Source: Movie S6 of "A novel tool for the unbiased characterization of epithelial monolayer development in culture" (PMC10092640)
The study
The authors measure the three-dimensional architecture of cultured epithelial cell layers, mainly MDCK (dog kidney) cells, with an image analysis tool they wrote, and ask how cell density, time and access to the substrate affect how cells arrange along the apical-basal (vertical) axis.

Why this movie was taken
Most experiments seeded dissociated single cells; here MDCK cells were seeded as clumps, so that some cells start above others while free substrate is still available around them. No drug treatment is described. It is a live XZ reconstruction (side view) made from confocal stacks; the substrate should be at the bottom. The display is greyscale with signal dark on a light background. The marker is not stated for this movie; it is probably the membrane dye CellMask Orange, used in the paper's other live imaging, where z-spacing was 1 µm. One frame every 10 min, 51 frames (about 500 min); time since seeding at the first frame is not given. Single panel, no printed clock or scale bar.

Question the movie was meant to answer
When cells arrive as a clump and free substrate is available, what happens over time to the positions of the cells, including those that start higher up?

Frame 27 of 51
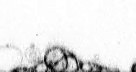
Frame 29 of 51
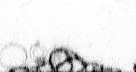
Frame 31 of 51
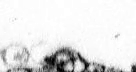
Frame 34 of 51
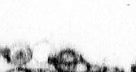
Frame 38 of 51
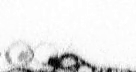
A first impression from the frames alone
The mound reverses its sideways travel as it begins to sink in earnest. Seen: the mound moves toward the former column side until about frames 36-38, then moves back the other way through frame 51. In frames 39-45 the upright boundaries in the flat layer on the column side shift much less, so whole-field drift does not explain the return. The sloping neighbour lengthens over the same period, and most of the mound's later descent falls in this phase. The notes record the outward shift but not the reversal. Inference: a force balance between the two flanks may switch, for example if the advancing side stops pulling. The upper cell would then be lowered by stretching between opposed neighbours rather than by sinking alone. The turn also coincides with loss of the dense knob's compact shape.

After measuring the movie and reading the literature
Settling cell mound stalls, then slides back
In one filmed clump of kidney cells flattening into a sheet, the last mound rode sideways with the spreading cells, stalled about when it began to sink, and roughly an hour later slid part of the way back without any change in its sinking rate.

What could not be tested comes first: no other clump was filmed, no force was measured, and the full stack is not available. Everything below is one mound in one section.

A clump of MDCK cells lands on collagen and flattens over about eight hours. The first reader saw the last mound travel sideways and then return, and proposed that a switch in the pull of its flanks lowers the upper cell.

The return is real. The mound moves about 18 px toward the former column side, holds until frame 38, then retreats 9-10 px. The retreat appears in 60 of 60 tracking windows, also relative to the right-hand layer, and the tracker recovers an injected shift and reports almost none for simulated sinking alone. Boundaries in the flat layer move about 1 px. Figure 10B adds an independent view: a fixed object stays put while the labelled cell and nearby core cells shift about 4 µm left between 400 and 500 min (hand-read). The single section may still exaggerate the distance.

The order of events corrects the title. The mound stalls at about frames 30-32 and the summit begins to fall at 32-34; the mound turns back at 38. Descent thus precedes reversal by 40-60 min, and its rate does not change at the turn. Two thirds of the fall simply follows it. The sloping neighbour lengthens after 38 mainly because the mound leaves a nearly stationary foot.

I favour carriage followed by relaxation, at about even odds. The mound rides with cells spreading over open substrate, stalls as its upper cell starts to insert, and shifts back as the advancing flank slows. In Figure 10B the right-hand gap is open at 300 min and largely covered at 400 min. Some measurements go against this. The timing of the sheet's stop depends on the fit, the green and orange cells still creep right after 400 min, and the left base edge may turn before frame 38. Left-flank pulling and ordinary wandering remain open. Stretching as the trigger of descent is not supported: in Movie S4, 1 of 1 tracked cell settles 11 px with about 1 px sideways shift, though it was not in a clump.

The source paper, the nearest known work, reports downward reorganization but not the sideways return. Spreading aggregates, meandering MDCK cells and lateral search before insertion are known. What is left is a modest new case: in this clump, sideways transport and sinking were separable in time.

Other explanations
1. Section effect as main cause (about 20%). The movie is one XZ section; y-motion of a tilted mound could mimic lateral motion. For: en-face texture in frames 31-33; pale spheres change texture. Against: Fig. 10B XY and XZ show the same leftward direction from 400 to 500 min. The movie's amplitude may be inflated, and the full stack needed to settle this is not available.
2. Active pull from the left flank or knob cell (about 15%). For: the knob elongates left at 38-39 and the base edge may turn near 34. Against: the knob sits above the layer, later merges with the pale sphere's outline and may be debris.
3. Undirected wandering of colony cells (about 15%). For: n=1; MDCK island cells meander (PMC5379206); the coincidence with the right sheet depends on the fit. Against: nearby core cells move together in XY.
4. Stage drift, splice or tracking error (<2%). Against: fixed references, fixed XY object, no correlation outlier at 38, and injected, null and sinking-only controls.

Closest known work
Nearest is PMC10092640 (opened, the source): same clump and cell; reports descent with rearrangement, not the lateral stall and return.
PMC5691206 (opened, passages): aggregates spread by cells entering an expanding monolayer, with permeation and slippage; no reversal in the passages read.
PMC5379206 (opened, passages): cells in expanding MDCK islands meander, so a change of direction is ordinary; no mound or descent.
PMC9616887 (opened, passages): Xenopus multiciliated cells move laterally and probe vertices before radial insertion; different tissue and direction.
PMC12442610 and PMC11908352 (not opened): active wetting of breast cell spheroids.
Left as new: the order in this one clump, stall and descent first, sideways return later, with unchanged sinking rate. Ten searches found no such report, but many returned off-topic papers, so this is weak evidence of absence.

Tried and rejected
Stage drift or tracking error as cause (rejected by references and controls). Reversal as trigger of descent (rejected: descent starts at 32-34, no rate change at 38). Opposed stretching as necessary for settling (1 of 1 S4 cell settles without travel). My earlier statement that the right sheet stops at 37-38 was weakened: one-break fits spread 32-38 and the ridge gives 29. Summit centroids discarded for timing because the knob and slope bias them. Some ridge tracks jumped edges before about frame 38 and were used only where the kymograph agreed. A check failed and was rerun as a check.

